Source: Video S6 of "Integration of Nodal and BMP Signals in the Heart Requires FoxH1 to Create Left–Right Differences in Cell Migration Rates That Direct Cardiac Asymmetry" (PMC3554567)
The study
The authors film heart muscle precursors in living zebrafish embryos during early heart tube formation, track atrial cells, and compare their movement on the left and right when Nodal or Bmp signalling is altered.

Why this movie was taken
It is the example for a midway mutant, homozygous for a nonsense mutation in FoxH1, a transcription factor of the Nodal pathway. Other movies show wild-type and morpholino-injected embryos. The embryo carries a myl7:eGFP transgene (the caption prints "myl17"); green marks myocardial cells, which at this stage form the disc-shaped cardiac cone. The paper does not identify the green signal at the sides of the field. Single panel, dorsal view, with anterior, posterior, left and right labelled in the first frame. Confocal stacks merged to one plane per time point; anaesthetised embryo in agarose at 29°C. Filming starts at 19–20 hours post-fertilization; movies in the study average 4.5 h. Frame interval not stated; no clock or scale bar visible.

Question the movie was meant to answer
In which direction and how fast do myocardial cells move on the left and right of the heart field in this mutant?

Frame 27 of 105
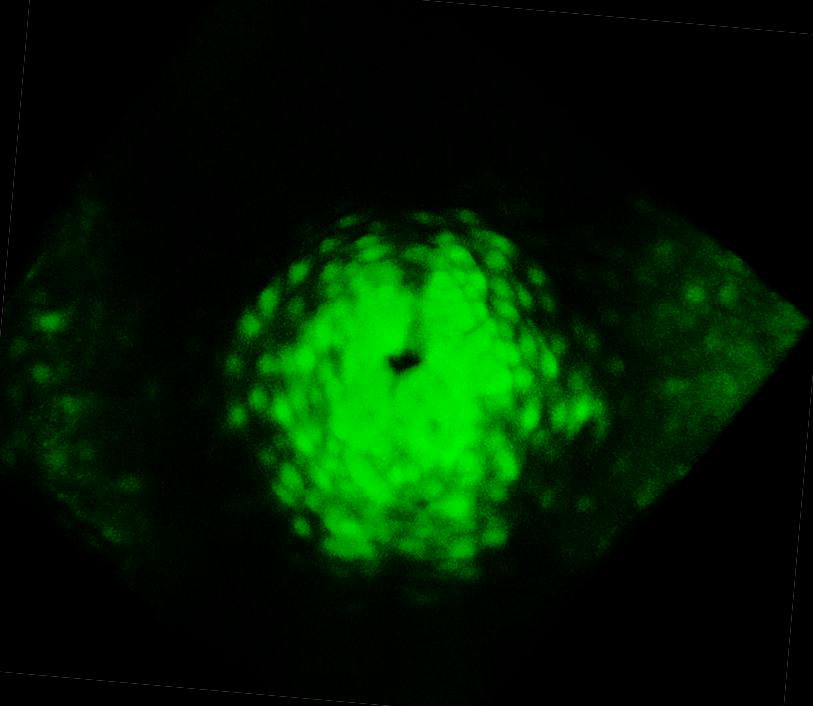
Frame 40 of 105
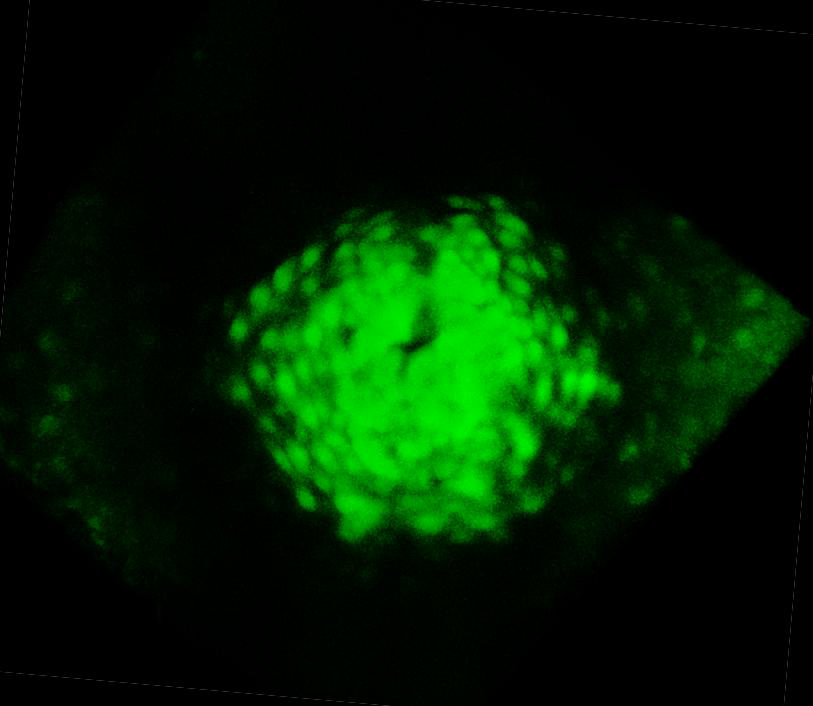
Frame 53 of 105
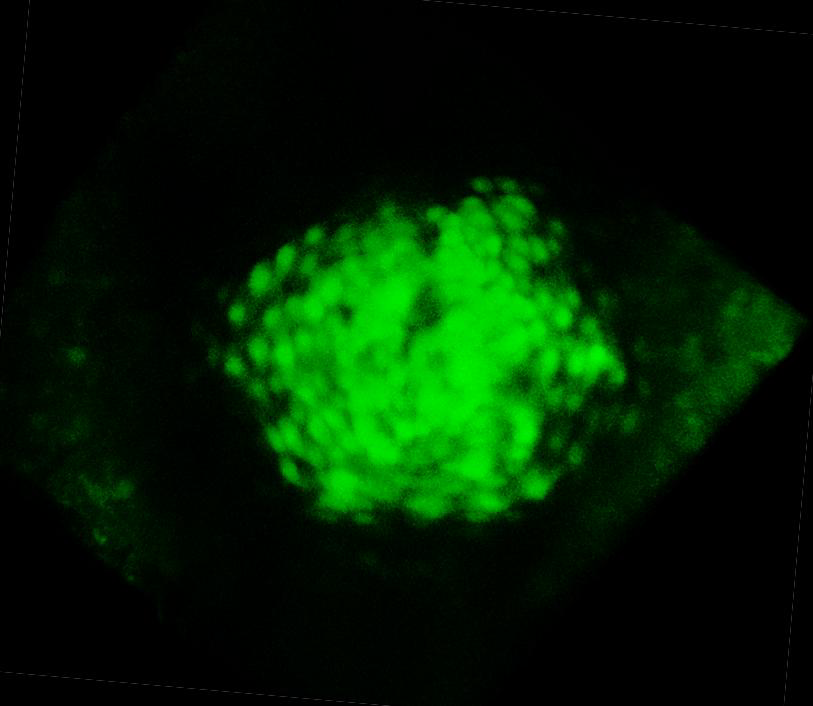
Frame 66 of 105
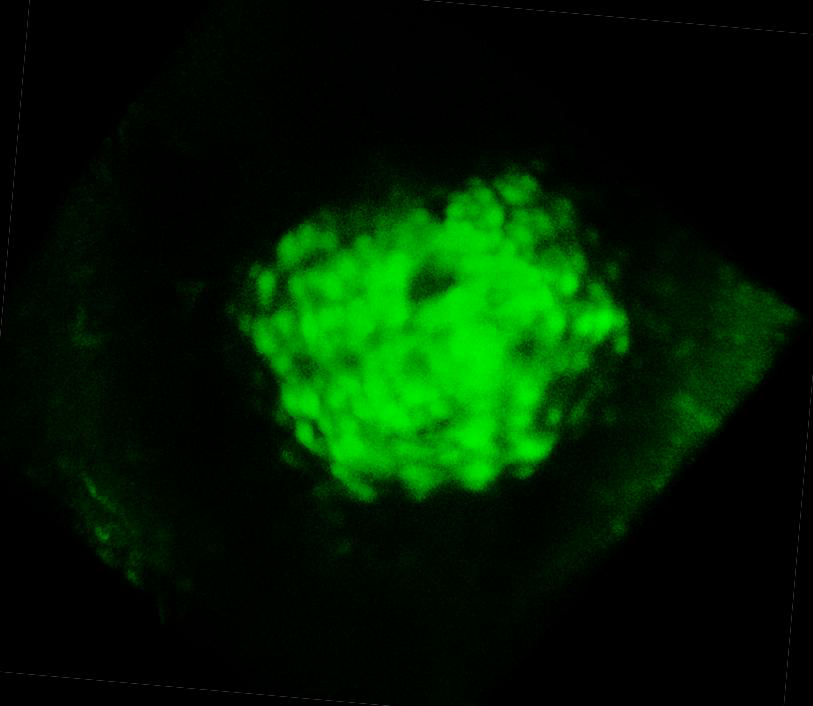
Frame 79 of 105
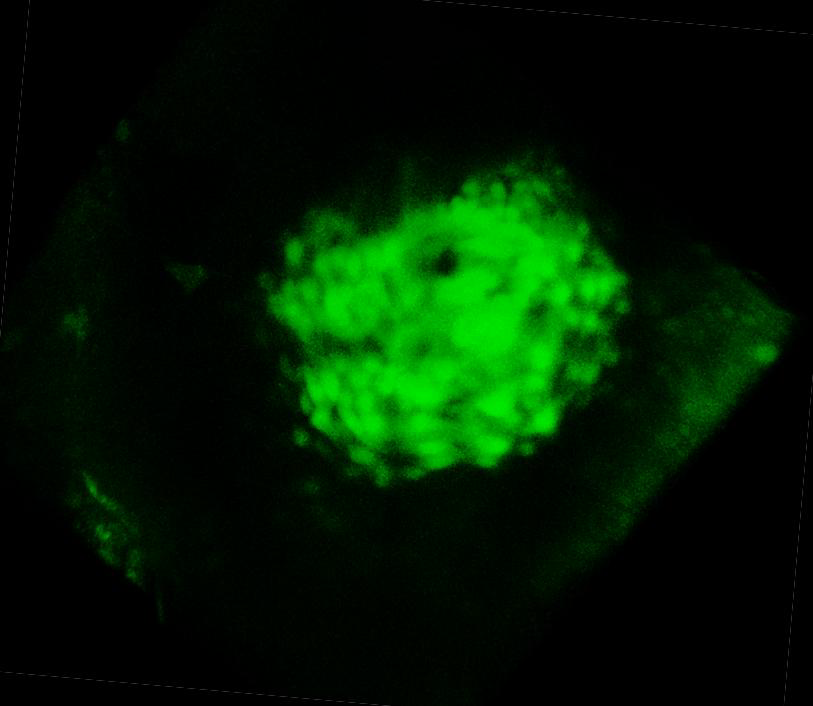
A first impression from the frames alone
The dark opening may be replaced by a second, more anterior opening rather than persisting as one moving lumen. Seen: the sharp oblique slit present from frame 1 thins through frames 30-45 and is a faint line by frames 51-57. A separate hazy area on the midline groove ahead of it widens over frames 39-66, then sharpens to a small dark spot by frames 72-84. The two coexist, joined by a thin line, around frames 40-57. Inference: myocardium closes over the first opening while the fusion seam reopens anteriorly, or one oblique shaft is seen at changing depth as the cone tips. Either way, the opening is an unsafe landmark for cone movement across this interval. The apparent anterior off-centring of the lumen could partly be a change of opening.

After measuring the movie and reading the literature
Heart cone's dark gap switches place
In a film of one mutant zebrafish embryo, the dark gap in the middle of the forming heart fills in while a neighbouring part of the same dark slit, slightly ahead and to the right, becomes the new dark gap, so the gap probably does not mark the same cells throughout.

Before the zebrafish heart becomes a tube, its muscle cells form a disc with a central gap. The first reader suspected that in this midway (foxh1) mutant the gap is replaced by one farther forward. The tests that would settle it, reslices and an endocardial marker, cannot be run on merged planes, and I did not hand-track bordering cells.

In this one embryo the change in darkness is real. The oblique slit fills from about 10-20 grey levels at frames 27-36 to about 80 at frame 48, while the haze ahead darkens from 120 to 57 by frame 57 and sharpens to 25-28 by frames 75-84. I found no splice and few saturated pixels. Against a ring of flow-tracked surface points, the darkest point shifted about 32 px forward and right by frame 69, settling at 22 px by frame 84; a ring started at frame 1 gave about 31 and 26 px. Flow error was under 6 px, but persistent holes in wild type (S1) and S3 drifted 16 and 10 px by the same measure, so the distance is approximate. The late spot probably does not mark the same tissue as the early slit.

Two details need correcting. Slit and haze are not separate holes in this projection: one dark region overlaps itself from frame 27 to 84, with a ridge of about 100 at the switch against a wall near 217. And the thin line at frames 51-57 is mostly a tail that already lay behind the open slit.

A clear forward switch recurs in 1 of 5 other movies. In the ntl morphant (S2) the gap is filled from behind by a dim curved shelf while a slit 55-66 px ahead, already faint in frame 1 and separated by a bright ridge, deepens. In S5 an arc closes the gap with only a faint slit ahead. Wild type closes without clear replacement; S3 and S4 keep one gap in shorter movies. No genotype effect can be claimed.

The best reading (inference, about 60%) is ordinary tube formation seen in projection: posterior cells move forward and fold under, the cone tips, and the sightline through one midline cleft shifts toward the seam. The Methods say these center cells involute, and Kidokoro 2022 describes convergence toward the anterior seam with ventral involution. Physical reopening (about 20%) rests mainly on S2.

I viewed all four figures and all movies; none follows the gap. The paper tracks cells, so its velocities do not depend on it. What is left is a caution: the gap is an unsafe landmark in this movie.

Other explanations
1. True closure of the first lumen and a physical reopening of the anterior fusion seam (second opening). For: S2 (1 of 6 movies), where the hole fills from 14 to 123 while a slit 55-66 px ahead of the tracked hole deepens (about 82 to 30), with a ridge of 136-177 between. That slit was already faintly present in S2 frame 1 (82), so it deepens rather than appears. Against in S6: dark continuity and low ridge. About 20%.
2. Pure viewing effect: one oblique shaft tipped relative to the optical axis with no folding. The same 2D signs fit and S6 alone cannot exclude it. Against: S2's advancing shelf. About 12%.
3. Artefact of focus, bleaching, saturation, stack-depth limit or stage drift. Against: cells beside the opening stay resolved, the spot is dark again (25-28) after the grey interval, and there is no splice. Clipping at fixed stack limits cannot be wholly excluded. About 5%.
4. One lumen carried passively with the tissue. Unlikely rather than excluded: a 22-32 px offset against flow error below 6 px, but persistent holes in S1 and S3 drifted by about 16 and 10 px in the same measure, and forward-backward agreement does not rule out bias where layers overlap. About 3%.

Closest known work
Nearest opened: PMC9492702 (Kidokoro 2022; passages). Live imaging shows the disc converging toward the anterior seam, posterior cells moving farthest, and the right half involuting ventrally and becoming hidden; in spaw morphants the tube forms at the midline without rotation. Same: geometry and movement that could shut a central gap from behind and shift it toward the seam. Differs: wild type and spaw loss, not foxh1; the passages read do not follow the opening. Left as new: only the description, in 1 midway embryo (and a different form in 1 ntl morphant), that the visible gap changes place.
PMC8230053 (review; opened, passages): tilting, involution and rotation of the disc, citing Rohr 2008; the opening is not followed.
PMC10560569 (opened, passages): posterior then anterior fusion and cone tilting, wild type and wnt9 mutants; no switch found.
PMC12539208 (opened, passages): Nodal and FGF in jogging; mentions ventricular cells around the lumen, not its fate.
Rohr 2008 (Circ Res), probably closest in mechanism, is known only through citations; not opened.

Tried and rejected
Whole-cone phase correlation was too coarse and was replaced by a local optical-flow ring. Reading the f51-57 line as the thinned slit was rejected because the tail coexists with the open slit at f27-33. The "two coexisting holes" reading of S6 was tested by component tracing and ridge height and not supported. Automatic darkest-point picking sometimes jumped to the outer edge or a dark left-side pit, so those values were not used for displacement. Not done: manual tracking of individual bordering cells, and other mask thresholds.

